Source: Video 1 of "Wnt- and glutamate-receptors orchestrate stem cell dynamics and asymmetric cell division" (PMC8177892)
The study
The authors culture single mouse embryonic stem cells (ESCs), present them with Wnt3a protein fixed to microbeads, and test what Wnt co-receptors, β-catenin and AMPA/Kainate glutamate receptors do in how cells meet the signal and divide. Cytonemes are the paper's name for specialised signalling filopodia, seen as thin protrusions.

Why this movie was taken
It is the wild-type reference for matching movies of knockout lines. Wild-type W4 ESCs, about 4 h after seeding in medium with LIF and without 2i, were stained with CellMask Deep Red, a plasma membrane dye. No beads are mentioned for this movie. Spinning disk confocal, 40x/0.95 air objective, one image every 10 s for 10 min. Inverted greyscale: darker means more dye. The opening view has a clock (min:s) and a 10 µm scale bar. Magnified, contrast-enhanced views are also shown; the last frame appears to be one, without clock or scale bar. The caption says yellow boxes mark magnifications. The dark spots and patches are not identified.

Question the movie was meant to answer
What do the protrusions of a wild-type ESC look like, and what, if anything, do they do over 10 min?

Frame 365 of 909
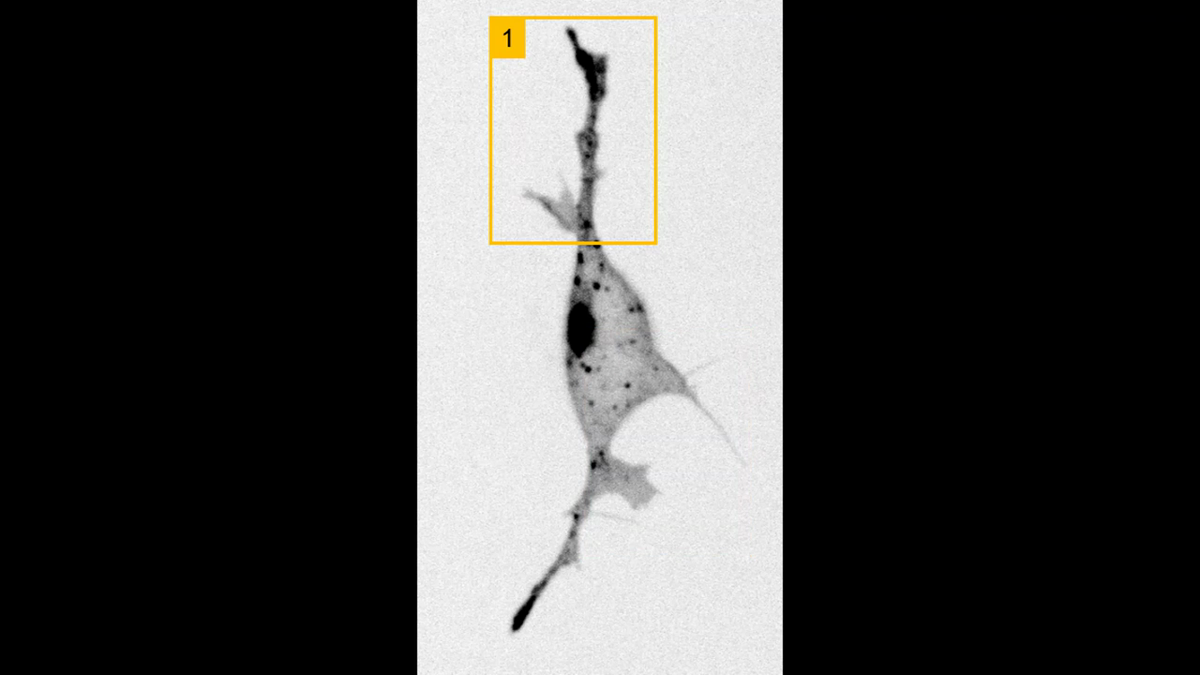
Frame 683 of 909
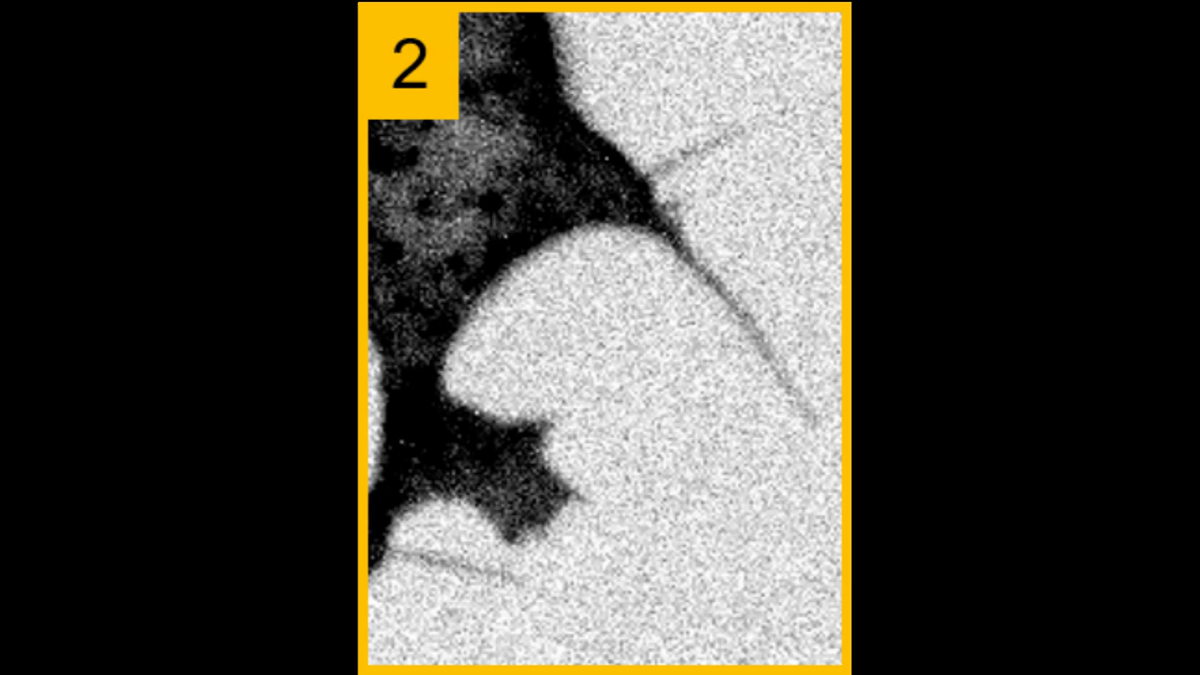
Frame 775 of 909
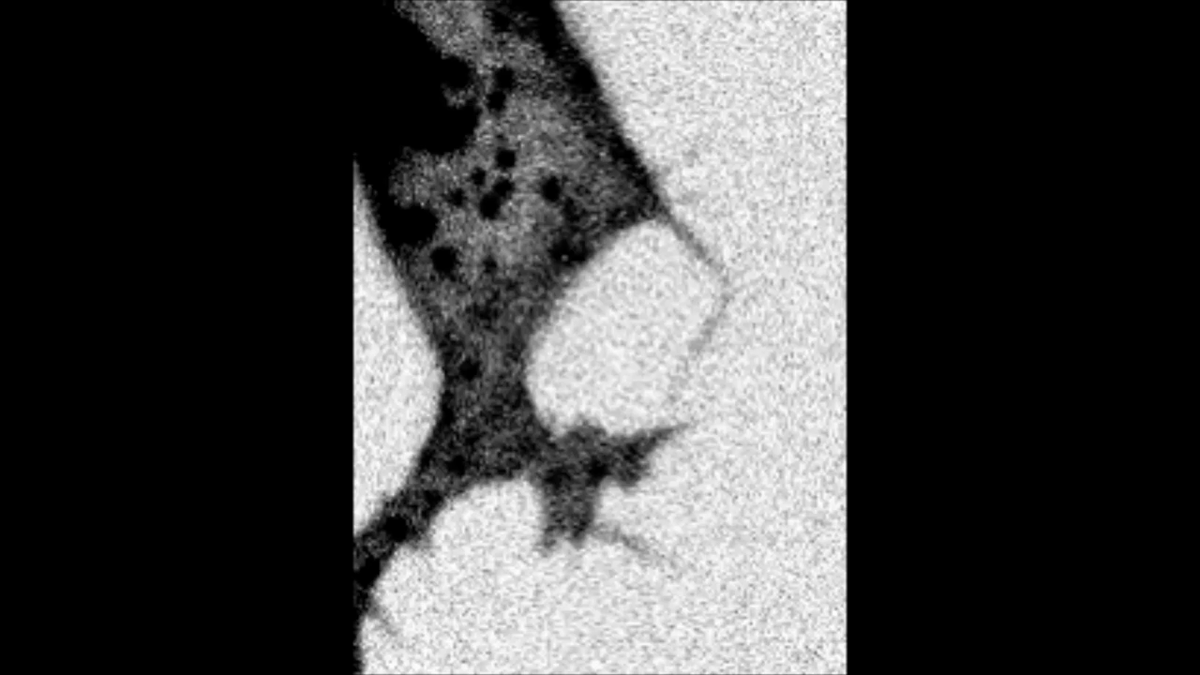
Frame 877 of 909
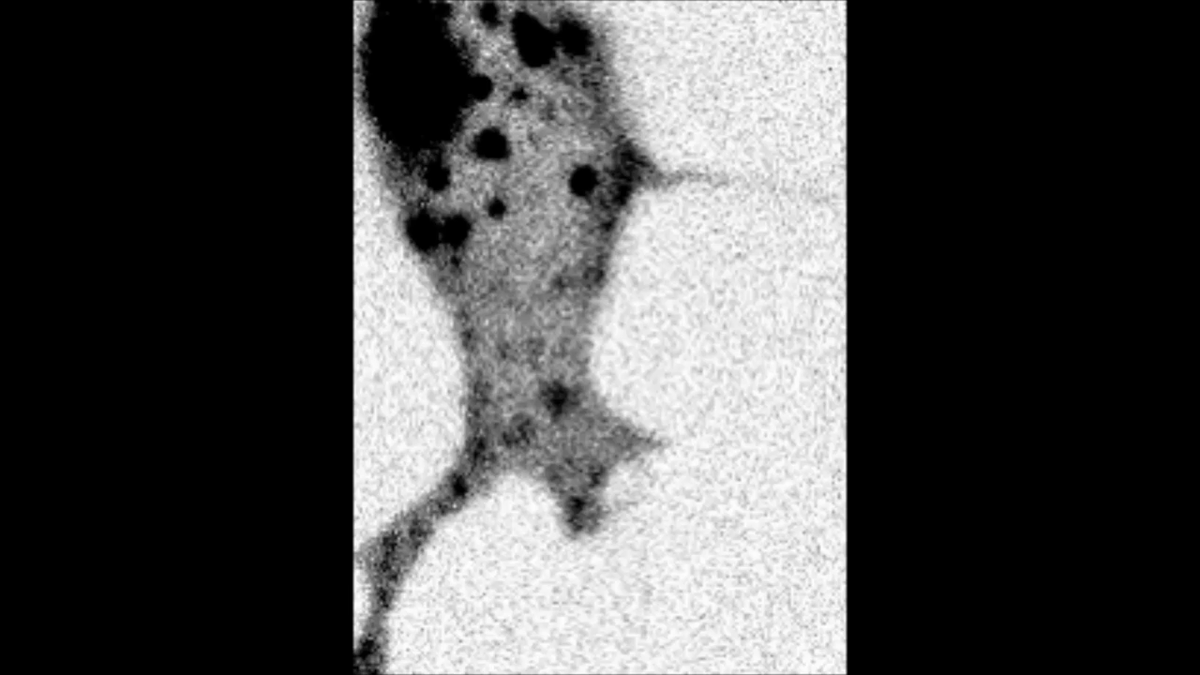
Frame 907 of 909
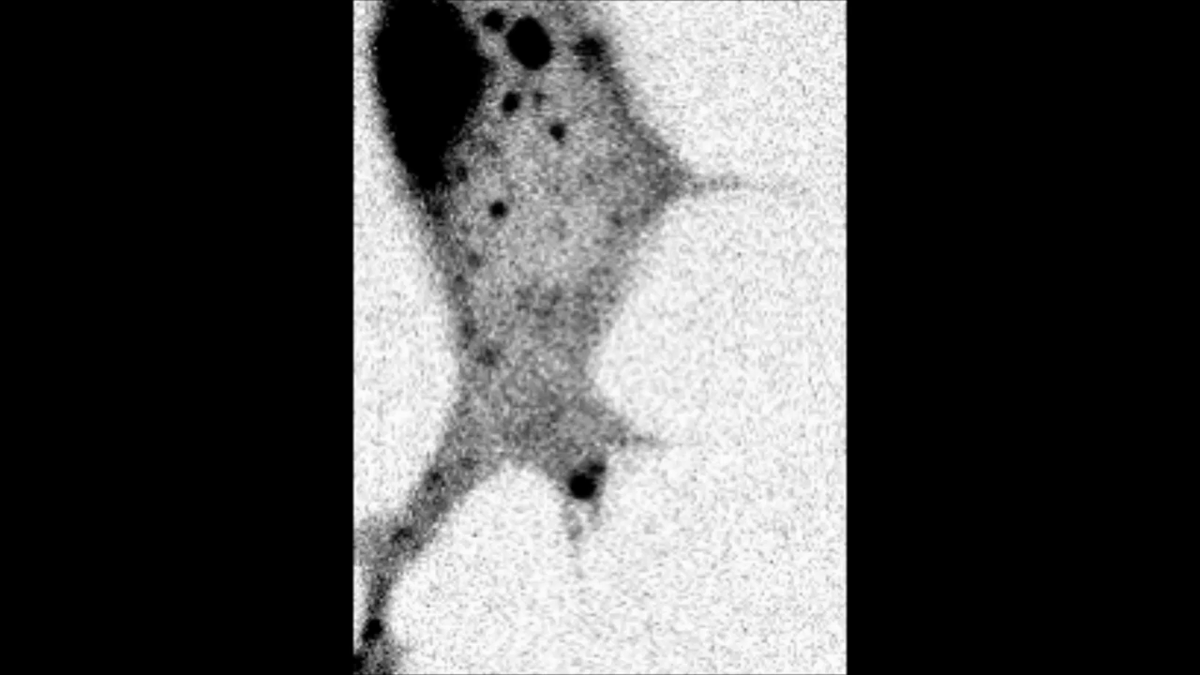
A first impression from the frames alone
A filopodium folds at one hinge, its tip meets the cell's own sheet, and the distal arm is lost within about 20 s. Seen: the shaft goes from straight to sharply kinked with both arms nearly straight, the tip swings until it meets or overlaps a point of the lower sheet around 02:30, and the roughly 7 µm distal arm is gone by 02:50. Known: filopodia can buckle and sweep as twist builds up in their actin shaft. Inferred: this could be self-contact followed by capture, fusion or severing, or contact-triggered collapse. A cell recognising its own protrusion would be unexpected in a movie taken as a plain reference.

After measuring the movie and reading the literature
Stem cell filopodium folds, then loses outer arm
In one cell, a thin protrusion bends sharply at one point, its outer part meets or overlaps the cell's own edge in a single image and vanishes from view 10-20 s later; the bend began about a minute before the meeting, so the meeting is probably not what caused the bend, and whether it caused the loss cannot be tested from one event.

What cannot be tested comes first. These are single 2D membrane views every 10 s, with no z-stack described, and there is one event in one wild-type cell. Whether the filopodium truly touched the cell's sheet, and whether that caused its loss, cannot be settled here.

What is seen is clear. A straight side filopodium kinks at about 90 s; the bend grows from roughly 35 to 86 degrees by 140 s as its outer 7-8 um swings towards the lower sheet. At 150 s the arm is continuous with the sheet's corner. At 160 s it is still visible, probably separated again by about 1 um, and at 170 s it is gone or at the noise limit. The stub ends within about 0.8 um of the old hinge and dwindles over two minutes. The unzoomed view agrees, and there is no jump in focus, position or dye.

The first reader's observation stands. The inference that self-contact caused the loss is weakened, not excluded. The fold preceded contact by a minute. In mutant cells, 2 of 2 self-overlaps found were not followed by loss within 20 s: one GriA3/4dKO filopodium with a comparable but rounder bend and one Lrp5/6dKO filopodium that met its own cell's process for about 170-200 s. The latter did fade by the end, which counts against a simple reading that contact is harmless. Another GriA3/4dKO arm was missing from one sample to the next without visible contact. These are single examples in other genotypes and give no rates.

The fate of the arm is open. Tilting out of the optical section fits its faint outer half at 160 s. Breakage fits the stub ending at the hinge, but no fragment was found. Dye in the sheet rose after the loss, as absorption would predict, but so did sheet area.

Sweeping and buckling filopodia are known, including in mouse ESCs (PMC8960877), and kink or breaking points with likely severing are described in growth cones (PMC9068697). The source paper shows this event in Video 1 without comment in the passages read; Figure 1E and the two figure supplements of the same imaging point out thin protrusions, not folding. I rate it a new case of a known kind, of low interest. Fast z-stacks comparing kinked filopodia with and without self-contact would decide.

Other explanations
1. Self-contact triggers collapse, capture, fusion or severing. For: loss 10-20 s after the only overlap frame (1 of 1); sheet-box dye rose from 1361 at 160 s to 1478 and 1493 at 170-180 s. Against: fold came first; arm probably clear of the sheet at 160 s; 2 of 2 longer self-overlaps in mutants not followed by loss within 20 s; the dye rise tracks sheet area (6820 to 7669 and 7823 px), so it cannot show absorption. About 10%. 2. Severing at the hinge irrespective of contact. For: stub ends at hinge, loss within one interval; growth-cone kink/breaking points are published. Against: no free fragment seen; the outer half fades first. About 35% as mode of loss. 3. Arm leaves the optical section. For: no z-stack described, outer half fades at 160 s. Against: it does not return in the next 100 s and the stub stays visible. About 45% as mode of loss. 4. Focus jump, splice or bleaching: against, a check. 5. Two filopodia crossing: against, one shaft bends progressively; under 5%. Modes 2 and 3 overlap with the main explanation, so the figures are not meant to add up.

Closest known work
PMC9068697 (opened), nearest: growth-cone filopodia bend at the cofilin/fascin transition, show a followed kink/breaking point, and a roughly 90 degree kink is described as likely in the process of severing. Same: one sharp kink and possible breakage there. Differs: neurons, that tomogram lies in the growth-cone body, no self-contact in the passages read. PMC8960877 (opened): filopodia rotate, sweep and buckle through actin-shaft twist in many cell types, including mouse ESCs. Same: sweep and buckling, same cell type. Differs: no loss of an outer arm at a hinge in the passages read. Left as new: one example of hinge folding followed by loss of the outer arm in a wild-type ESC. PMC7132109 (abstract only): ESC cytonemes react to Wnt sources. PMC6750930 (abstract only): macrophage filopodia leave about 30 nm membrane particles, not a micrometre-long arm.

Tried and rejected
First fit of the bent shaft returned nothing, replaced by a grid fit. Drift, focus and bleaching tested, not the cause. Search for a residual arm at any angle and in averaged frames found nothing from 180 s, while the same measure finds the visible arm at 130-160 s with contrast 34-45; the 170 s value (9.7) is marginal. Dye transfer to the sheet: rises, but with sheet area, so uninformative. Video 7 hinge measured: bend confirmed in most samples, fits at 1017-1025 unreliable. Searches for filopodial self-contact and scission gave no match; weak evidence, titles and abstracts only.

